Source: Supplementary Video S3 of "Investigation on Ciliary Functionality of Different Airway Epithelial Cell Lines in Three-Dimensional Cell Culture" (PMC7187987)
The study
The authors grow human airway epithelial cell lines or primary airway epithelial cells together with human airway fibroblasts as 3D tissue models under airlift conditions, on decellularized porcine small intestinal submucosa (SIS) or transwell inserts, and assess morphology and the function of kinocilia (motile cilia).

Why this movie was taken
It shows the model made with human primary airway epithelial cells (hAEC) and fibroblasts on SIS, cultured for 30 days and used as a reference for the cell line models. The apical surface is filmed in a single panel of unlabelled greyscale light microscopy; there is no fluorescent marker. The tissue was pinned in a dish, submerged in culture medium at 37°C and filmed through a 20× or 40× water immersion objective (which one is not stated). Original recordings were 1000 images of 640 × 480 pixels at 100 images/s; this file has 101 frames, and whether it keeps that frame interval is not stated. No scale bar or clock is printed.

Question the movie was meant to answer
Is there ciliary activity on the apical surface of this model, and if so, what are its pattern, direction and extent?

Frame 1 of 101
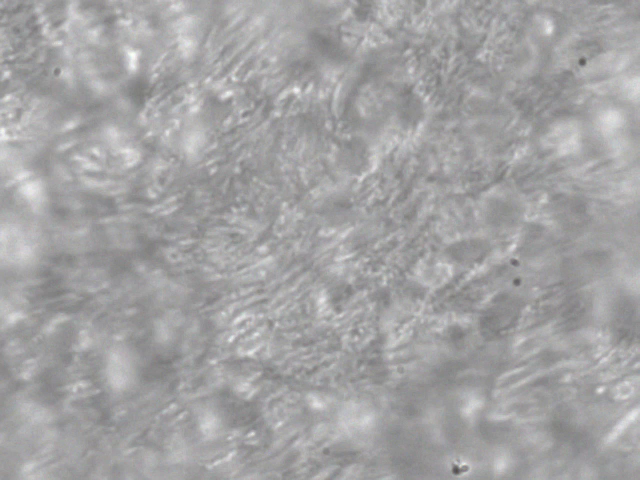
This is an airway lining rebuilt in culture: primary human airway epithelial cells, supported by fibroblasts on a decellularized intestinal matrix, have had 30 days to differentiate, much of it typically facing air. In native airway, multiciliated cells each carry some 200 or more motile cilia. Dynein motors burn ATP to slide the microtubule doublets of each axoneme, bending the cilium in a fast effective stroke and a slower recovery stroke, usually around 10 times a second at body temperature. Neighbours coupled through the fluid beat slightly out of phase, and when cells share a planar polarity the carpet drives mucus one way. The movie asks whether this tissue has built such a carpet, and whether it beats in a common direction.

The apical surface already looks richly ciliated: fine, short strands, visible without label by refraction, cover much of the focused area. Many neighbouring strands lean along a similar oblique axis, suggesting shared alignment, though some patches are disordered. Smoother rounded areas among them are probably non-ciliated or secretory cell apices, while blurred zones likely reflect an uneven surface leaving the focal plane. One frame cannot show beating; a leaning cilium may be active or stalled.

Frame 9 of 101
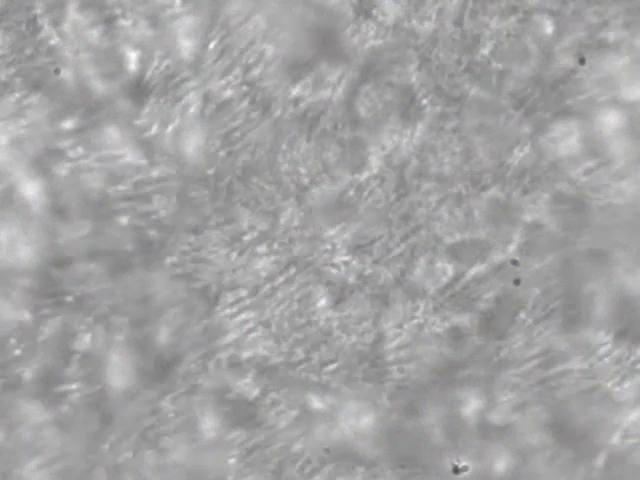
The cilia are beating, which settles the question left open by the first frame. Across most of the focused surface, strands re-pose within one or two frames, switching between long oblique streaks and short bright dots, while the rounded cell apices beneath hold their places. Drift or refocusing would move everything together, so dynein-driven bending is the best explanation. A strand probably looks long when its cilium lies flat and dot-like when it points toward the lens.

The poses recur, so the stroke is rhythmic, but not at one shared rate. Along the left edge of the central ciliated area, cilia return to a similar pose in every second frame, while an out-of-focus patch at the lower left returns in every third. Neighbouring cells therefore keep separate time, yet many share an oblique axis, which supports aligned beating locally, though not yet its direction. With the frame interval unknown, these repeats give no frequency and could be aliased. The dark specks do not move, and they sit at the same places in another culture filmed for this study. They are dirt in the light path and cannot report fluid transport.

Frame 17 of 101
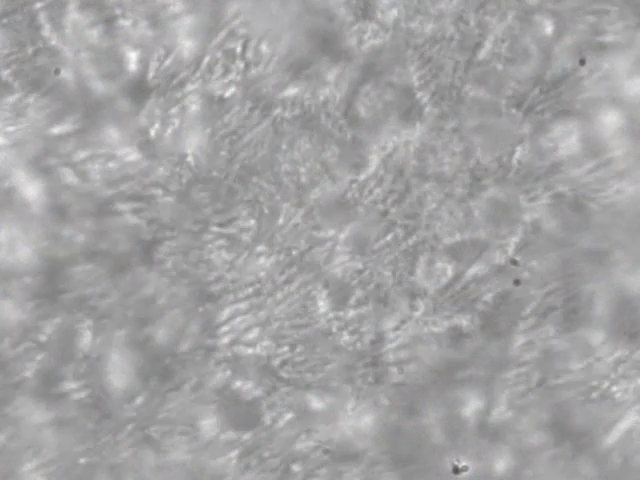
The multiciliated cells keep beating with no sign of slowing, and the rhythm of some patches is now clear. At the left edge of the central ciliated area, cilia stand as nearly parallel streaks along the margin in frames 11, 13, 15 and 17 and take a different, more broken pose in the even frames between. On a cell toward the upper right, a brush of cilia scarcely visible in frame 9 lies flat as a dark fan in frame 17, while its base stays put.

This favours repeated bending about fixed basal bodies, returning about every two frames. At the original 100 images/s that would mean close to 50 Hz, far faster than the roughly 12 Hz reported for human tracheal cilia (PMC7468155), so this file probably has a longer frame interval and the rhythm is aliased. The soft flicker in the blurred area beside the central patch probably comes from cilia beating outside the focal plane, so focus alone understates the active extent. The stroke axis remains locally shared, but no travelling wave or net transport is clear.

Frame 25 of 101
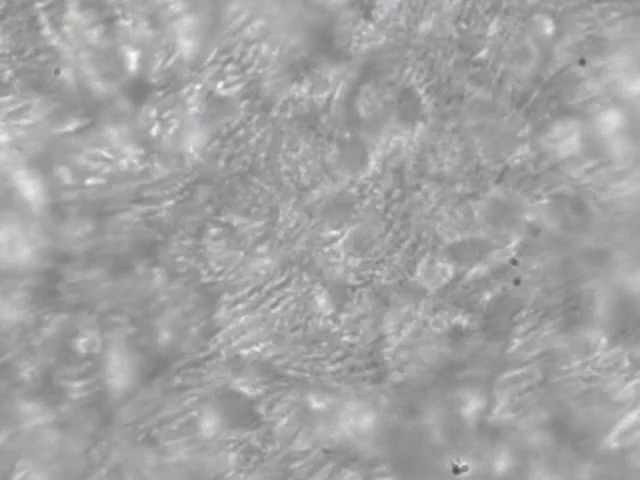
The multiciliated cells keep beating throughout, and separate groups hold no fixed phase relationship because their apparent rhythms differ. Cilia at the left edge of the central area look alike in frames 17, 19 and 21, and again in 23 and 25, with another pose in the frames between. By 25 the odd-frame pose no longer resembles that of 17, so the cycle is probably slightly longer than two frames and the poses slowly drift. Near the upper left, similar arrangements of streaks and dots recur five frames apart instead, in 18 and 23 and in 20 and 25, as expected if a cycle there takes about two and a half frames.

Cells probably beat at different intrinsic rates, with fluid coupling too weak to lock them across this distance, though coarse sampling could exaggerate the mismatch. In frames 23 and 25 the left-edge cilia sweep obliquely over the neighbouring blurred area, and the dark fan at the upper right has faded, as expected mid-cycle. The stroke axis remains shared locally, but effective and recovery strokes cannot be told apart, so direction stays unresolved.

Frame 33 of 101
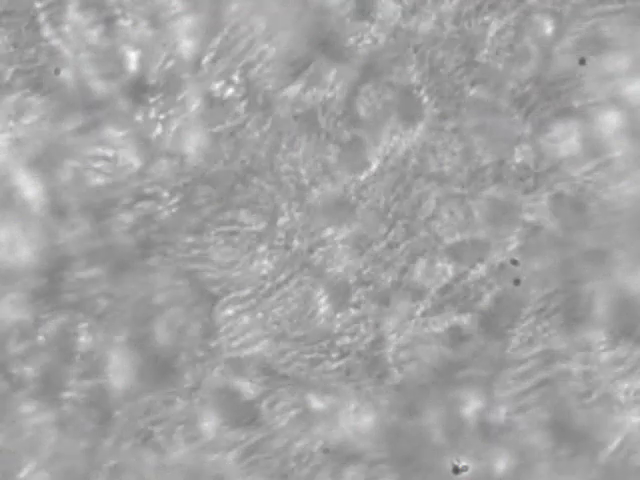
Multiciliated cells continue repetitive beating without a common rhythm. At the left edge of the central area the two-frame alternation is now at its clearest: cilia look alike in frames 28, 30 and 32 and take a different shared pose in 29, 31 and 33. In the upper-left group, similar poses recur five frames apart, most clearly in 28 and 33, which still fits a cycle of about two and a half frames. A patch just above the left edge throws speckled cilia over its neighbour and is alike in 26 and 28, but repeats less clearly than either. That strengthens the view that cells run at different intrinsic rates with weak fluid coupling, although coarse sampling could magnify a small difference.

Cilia lying across the area beside the left edge in frame 25 have pulled back by 26, and by 33 they form shorter, curved strands along an exposed margin. Flicker in the blurred area now resolves into strands and dots, supporting activity there. Stroke direction remains unresolved.

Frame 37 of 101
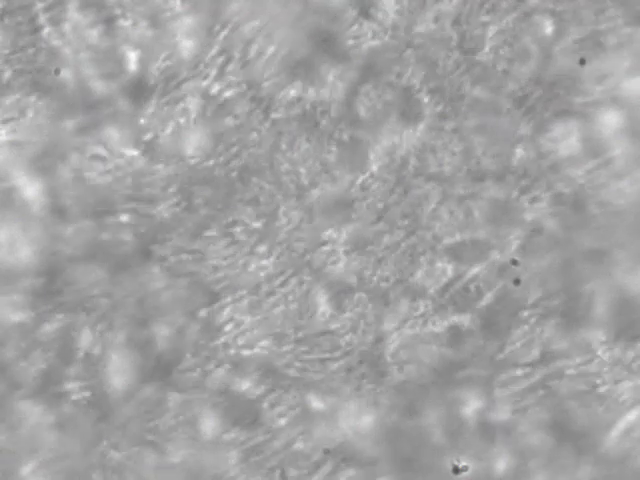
Cilia on the left edge of the central area keep alternating every two frames, while those at the lower left return every three. At the left edge, cilia share one pose in frames 33, 35 and 37 and the opposite one in 34 and 36, standing clear of the neighbouring blurred area as parallel strands in 36 and spreading into shorter pieces over it in 37. The out-of-focus patch at the lower left instead looks alike in 33 and 36, and again in 34 and 37. The upper-left group follows neither: its dots in 33 become oblique streaks in 34 and 36, and in 37 it remains streaked.

Each group therefore seems to hold its own rhythm rather than wander between several. Two or three frames at 100 images/s would mean about 50 or 33 Hz, implausible for human airway cilia. Sparse sampling, perhaps one original image in ten, is a likelier explanation, so these apparent periods are not true ones. The cilia are clearly active; stroke direction remains unresolved.

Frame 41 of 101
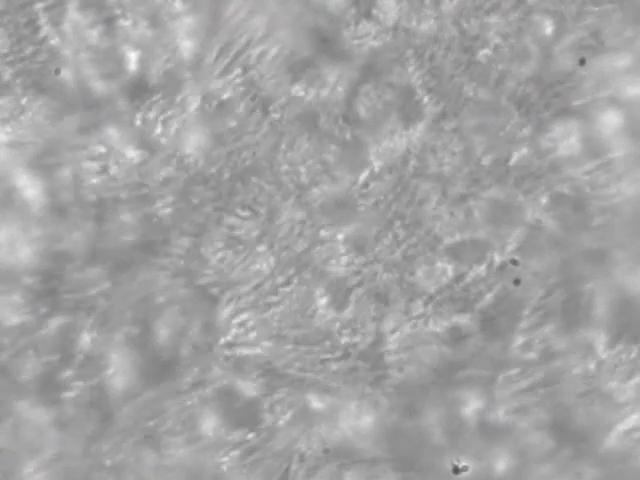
The multiciliated cells beat on, and two neighbouring patches now alternate nearly together, frame by frame. Just above the left edge of the central area, cilia lie flat as long streaks in frames 38 and 40 and shorten to bright dots in 39 and 41. At the left edge itself, where the two-frame alternation continues, cilia form longer parallel streaks in 38 and 40 and look shorter in 39 and 41, ending curved along a withdrawn margin. These neighbours may share a rhythm locally, probably through fluid coupling, but two patches with slightly different rates would also fall into step for a while.

A two-frame repeat would mean 50 Hz at the original rate, far beyond human airway cilia, so it further supports sparse sampling. Under such sampling, the repeats of two frames here and three at the lower left could reflect a beat-rate difference of only 1-2 Hz. The upper-left group, streaked in 38, 40 and 41 with more dots in 39, follows only partly. The dark specks are on the optics, so transport and stroke direction remain unresolved.

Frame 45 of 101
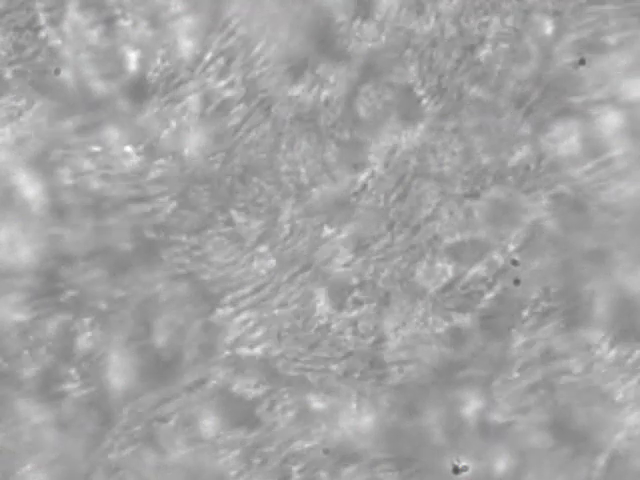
The cilia keep beating, but the patch just above the left edge of the central area falls out of step with that edge. The left-edge cilia go on alternating, alike in frames 41, 43 and 45 and less strongly in 42 and 44, though they look streaked through much of the stretch. The patch above does not repeat between 42 and 44, when it is broken into dots, and spreads into long streaks only by 45. That weakens the shared rhythm I suggested; the earlier match may have been two slightly different rates passing through step.

Orientation is steadier than timing. Cilia toward the upper left lie at about 45 degrees across the field, those at the left edge at about 30, and those between that edge and the far left nearly flat, at about 10. The beat axis therefore probably turns between regions, as expected if planar polarity aligns neighbours without a tissue-wide cue. With only specks on the optics to track, stroke direction and transport stay unresolved.

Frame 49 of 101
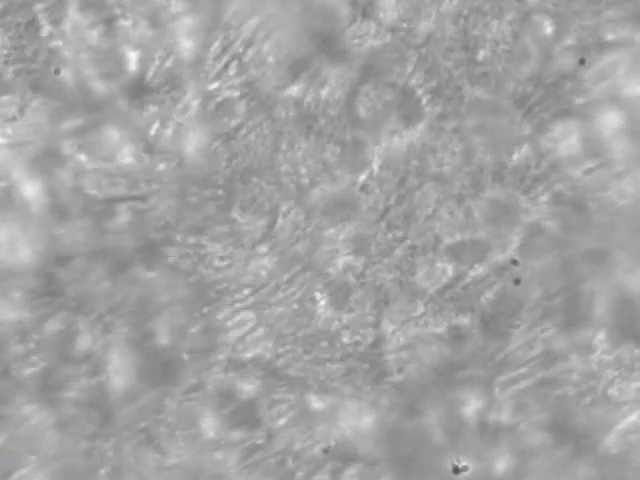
Cilia within a single tuft appear to move together even though separate groups keep their own timing. Between the left edge of the central area and the far left, cilia lie nearly flat as streaks in frame 45, gather into short bright pieces in 46, stretch out in 47, shorten again in 48, and in 49 a long dark band appears along the same axis. That band is probably several cilia bent side by side, as hydrodynamic coupling is strongest over such short distances, though a mucus strand is possible.

The patch just above the left edge draws into a compact, rounded cluster in 46, then spreads back over its neighbour in 47 to 49. The cluster probably marks one cell's apex, so its cilia reach well beyond their own cell. Meanwhile the left-edge cilia keep their two-frame alternation, sharing one pose in 45, 47 and 49 and another in 46 and 48. The regional beat axes I described persist, but sampling is too sparse to tell effective from recovery stroke, and specks on the optics report no transport.

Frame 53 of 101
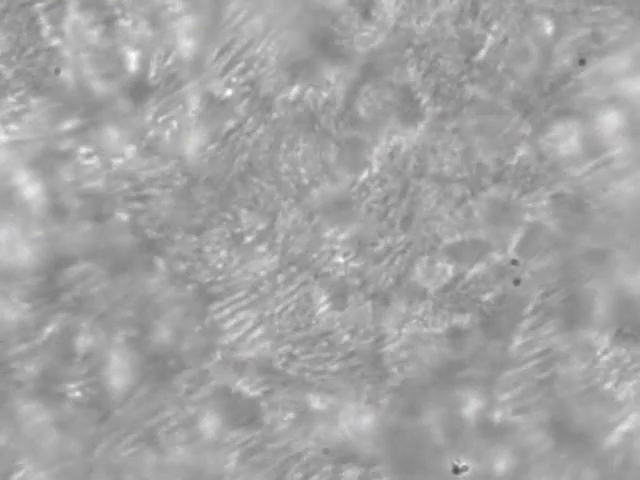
The far-left tuft keeps bending its cilia along the same nearly flat axis, and what follows weakens the mucus-strand reading of its dark band. The band vanishes in frame 50, returns close to the same line in 51, and breaks into shorter dark lines by 53. The whole tuft looks most alike two frames apart and opposite in consecutive frames such as 49 and 50. A strand carried by flow should persist or travel one way, so a band that comes and goes with the beat is probably a group of cilia lying flat together.

At the left edge of the central area, cilia return to an evenly spaced comb of parallel strands in 49, 51 and 53, with another pose in 50 and 52. Neighbours there have probably reached similar stroke phases while their bases stay spaced apart. Just above, the patch draws into a rounded, speckled cluster again in 53, close to its place in 46, which supports one cell's apex. Timing between patches still differs, and direction and transport remain unresolved.

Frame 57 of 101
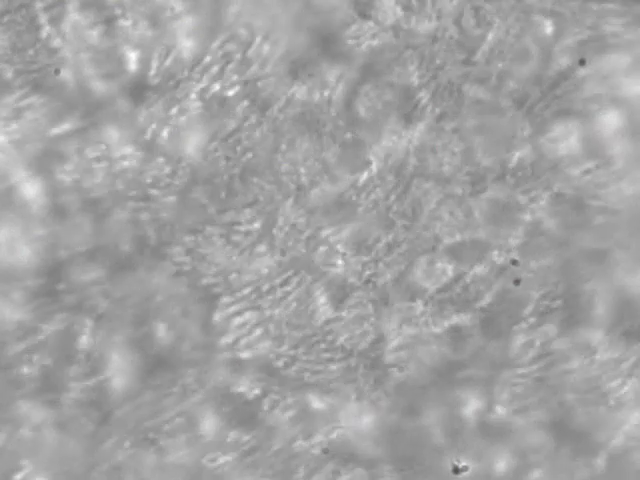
The cilia keep beating, and the lower-left cells continue to repeat every three frames, although they lie out of focus. Cilia there form similar oblique streaks in frames 53 and 56, while the same compact bright patch appears in 54 and 57. This area also looked alike in 33 and 36, so its cells probably hold a steady rhythm of their own, although sparse sampling still gives no true frequency.

The patch just above the left edge of the central area loses its rounded outline: its cilia spread over the neighbouring area in 55, are less distinct in 56, and spread again as short pieces in 57. The left-edge cilia stay mostly aligned as parallel strands but still alternate, alike in 53, 55 and 57 and different in 54 and 56. In the upper-left group, fine streaks give way by 57 to thicker, looped outlines, probably small bundles of cilia bent together; a similar arrangement was present five frames earlier. Local axes persist through these pose changes, but stroke direction and transport remain unresolved.

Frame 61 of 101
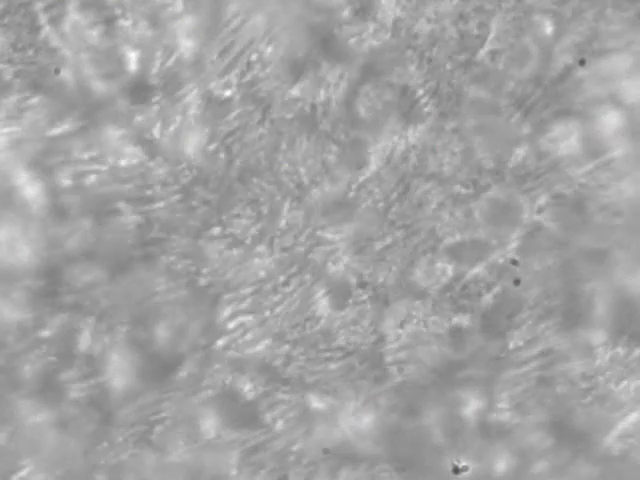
The multiciliated cells keep beating, and their cilia now reveal how far they reach over neighbouring cells. Within the central area, a small, smooth, rounded patch is mostly clear in frames 58 and 59, crossed by glints and strands in 60, and clear again in 61. It is probably a non-ciliated apex swept by surrounding cilia, so gaps between ciliated cells need not leave gaps in the active surface.

The left-edge cilia are not in one phase, and their alternation is at its least regular between 57 and 60. In frame 60 the upper strands reach across the margin while those lower down are pulled back into curved outlines; by 61 they form thicker, brighter parallel strands. The far-left tuft goes from dots in 57 to nearly flat streaks in 59 and 61, still on its own axis.

At the lower left, the compact patch of 54 and 57 is similar again in 60, so the three-frame repeat holds there even while the left edge falters. Stroke direction and transport remain unresolved.

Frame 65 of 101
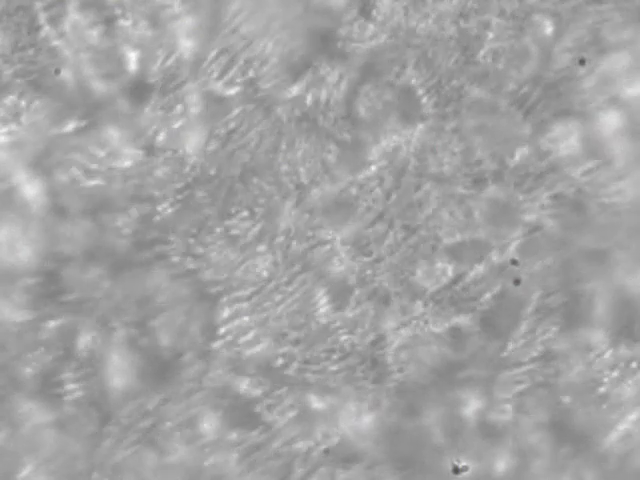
The left-edge cilia of the central area settle back into a clear two-frame alternation. They stand as thick parallel strands along a withdrawn, curved margin in frames 61, 63 and 65, and reach farther over the neighbouring blurred area in 62 and 64. The patch just above partly follows, with more rounded, dotted outlines in 63 and 65 and looser strands in 62 and 64 that match each other poorly. These neighbours may couple weakly through the fluid, but two slightly different rates drifting through step would look the same. The left-edge rhythm is the same as before its brief irregularity, so the beat rate itself probably did not change.

At the lower left, short bright pieces appear in 62 and, as a neat stack of parallel bars, in 65, so that region keeps its slower apparent repeat of three frames. Near the lower right edge, cilia go from streaks to dots by 65. Two alternating poses cannot reveal stroke direction, and nothing in the field reports transport.

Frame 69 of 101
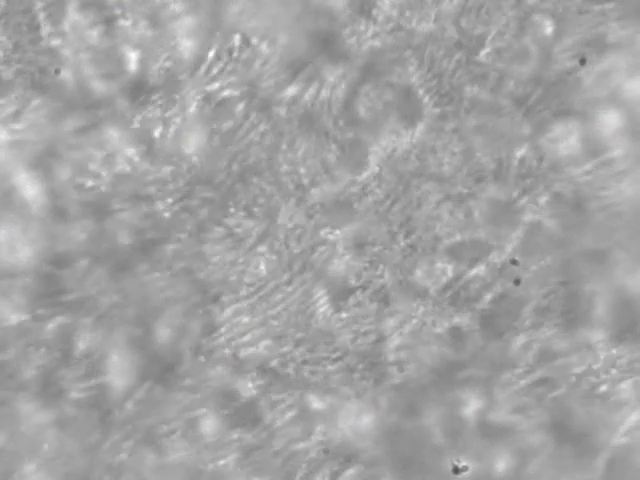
The ciliated cells keep beating, and the clearest recurring pose is now at the lower left. The small stack of parallel bars seen in frame 65 stretches into longer streaks in 66 and 67, returns as bright bars in 68 and fades into a flatter streak by 69. The compact bright patch beside it is likewise alike in 65 and 68 and in 66 and 69. Both continue the three-frame repeat there, though sparse sampling still hides the true rate.

The left edge of the central area keeps its two-frame alternation. Its cilia reach outward in 66 and 68 and stand nearer the margin in 67 and 69, when they form long, fine parallel strands. Those strands look a little different each time, as expected if the cycle is slightly longer than two frames and each return catches a slightly earlier point of it. Near the lower right edge, dots in 65 become streaks, then dots and short pieces again by 69. Each region therefore still keeps its own timing, and direction and transport remain unresolved.

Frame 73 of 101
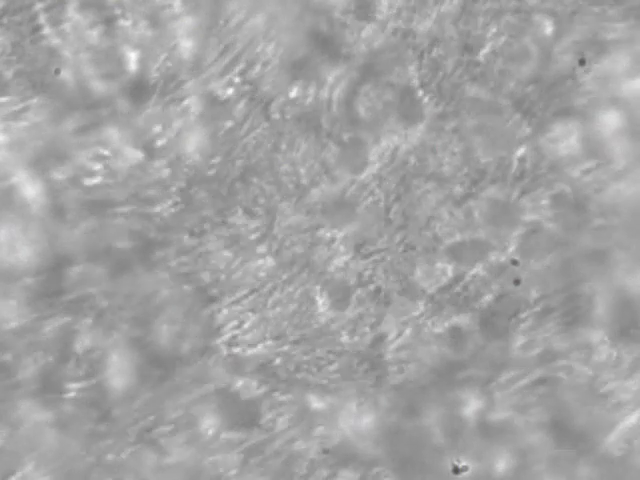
The cilia keep beating, and a single steady rhythm accounts for the left edge of the central area. Its cilia reach outward in frames 69 and 71, draw back to a curved margin in 70 and 72, and in 73 stand as bright, broken strands closer to the pose of 71 than to that of 72. A steady cycle slightly longer than two frames would alternate in this way while the poses slowly shift, so no change of beat rate is required; aliasing still hides the true frequency.

The lower-left stack shows bright bars in 70, 71 and 73 but fragments in 72, and its neighbouring patch matches in 70 and 73 but only weakly in 69 and 72. The three-frame repeat there is therefore close but not exact, as if a cycle were slightly longer than three frames. The patch just above the left edge looks more rounded in 70 and 72 and flatter in 71, but its details do not recur, so any coupling to its neighbour is loose. Near the lower right edge, dots give way to long curved streaks by 73. Neither stroke direction nor transport is revealed.

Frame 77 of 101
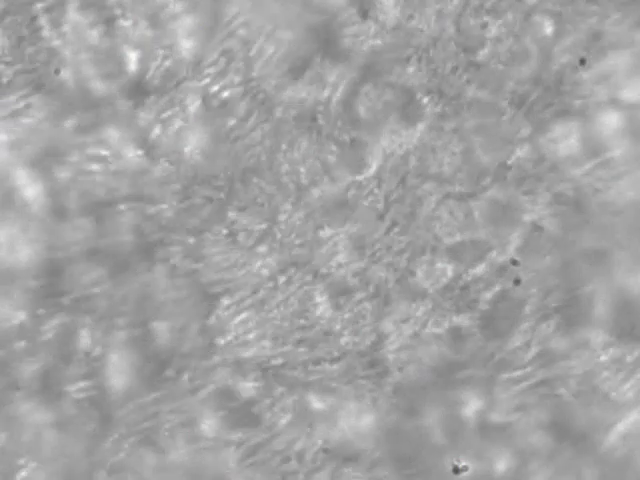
The left-edge cilia of the central area continue their two-frame alternation, drawing back to a curved margin in frames 74 and 76 and taking another pose, farther over the neighbouring area, in 75 and 77. Successive drawn-back poses resemble one another less the farther apart they lie, so the cycle is slightly longer than two frames and creeps against the sampling. Such regularity suggests that the dynein-driven beat of this group is steady, although aliasing prevents its true rate from being read.

The patch just above is rounded in 74 and spread in 75, like its neighbour, but still reaches outward as flat streaks in 76, so any coupling remains partial. At the far left, cilia keep their nearly flat axis, with a thin dark line along it by 77 and much the same arrangement two frames earlier. Stroke direction and transport remain unresolved.

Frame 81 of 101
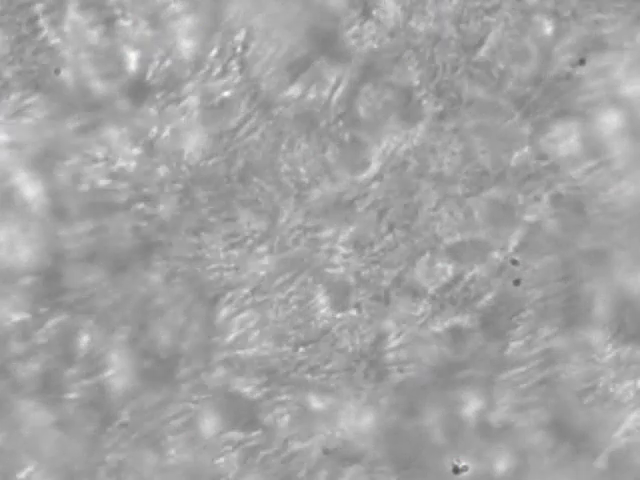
The left-edge cilia of the central area stay in their two-frame alternation, with a fairly steady beat. They share one pose in frames 78 and 80, with broken strands lying beyond the margin in 80, and the opposite one in 79 and 81, when they draw back into curved, looped outlines. Over the 20 frames since 61 that rhythm amounts to about nine and a half cycles, or roughly 2.1 frames each. This is only an apparent rhythm: aliasing could still hide a faster beat.

The patch just above looks rounded in 78, flat in 79 and looped in 80, without a matching two-frame repeat, so coupling to its neighbour is at most partial. The upper-left cilia alternate too, as bright pieces in 77, 79 and 81 and finer streaks in 78 and 80. A faint ring over the blurred area in 80 might be a passing droplet or out-of-focus cilia. It cannot show transport, and stroke direction stays unresolved.

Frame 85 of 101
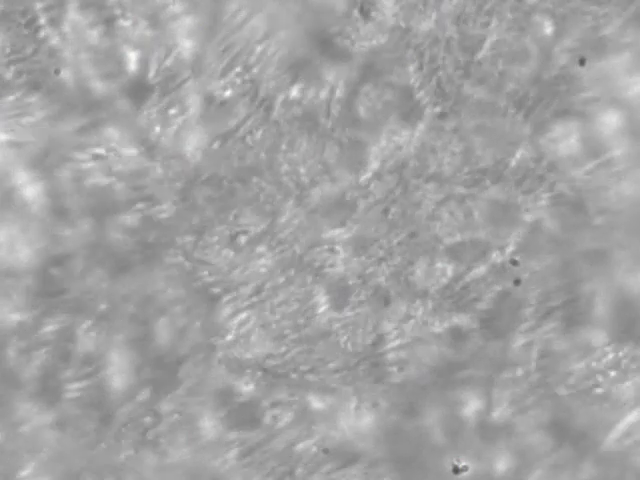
The cilia keep beating, and the cells at the lower left return to similar poses every three frames while those at the left edge of the central area alternate every two. At the lower left, a compact bright patch looks alike in frames 81 and 84, and short parallel bars beside a second bright patch appear in 82 and 85, so the local three-frame repeat is now at its clearest. The left-edge cilia are withdrawn in 81, intermediate in 82, withdrawn in 83, well out over their neighbour in 84 and back in 85, which fits their apparent cycle of slightly over two frames.

The two groups therefore probably beat at different rates, too far apart for fluid coupling to lock them, although aliasing could exaggerate a small difference. Inside the central area, the smooth apex is clearest in 82 and 85 and obscured in 83 and 84, so surrounding cilia still sweep over it. Local axes persist, but stroke direction and transport remain unresolved.

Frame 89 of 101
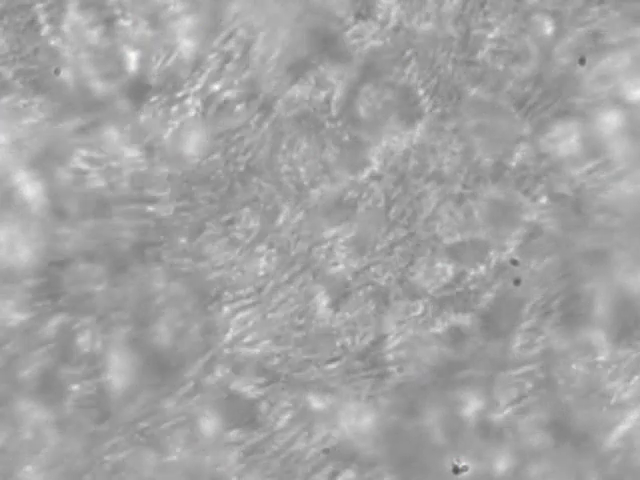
The cilia keep beating, and the lower-left cells hold their three-frame rhythm for another cycle. Their compact bright patch and short bars, seen in frames 82 and 85, return in 88, though with fewer bars, and the rounder patch of 86 reappears in 89. Just above the left edge of the central area, cilia are looped in 85 and 87, spread flat over the neighbouring area in 86 and 88, and are broken into short pieces in 89, close to a two-frame repeat. The difference in apparent rate between these regions therefore persists, as expected if each cell's dynein-driven rhythm runs largely on its own, although aliasing still hides the true rates.

The left-edge cilia below reach out in 86, curve back in 87, form thick parallel strands in 88 and finer, broken ones in 89, so they match their neighbour only partly. Toward the far left, long, nearly flat streaks in 89 show that tuft still bending along its own axis. Stroke direction and transport remain unresolved.

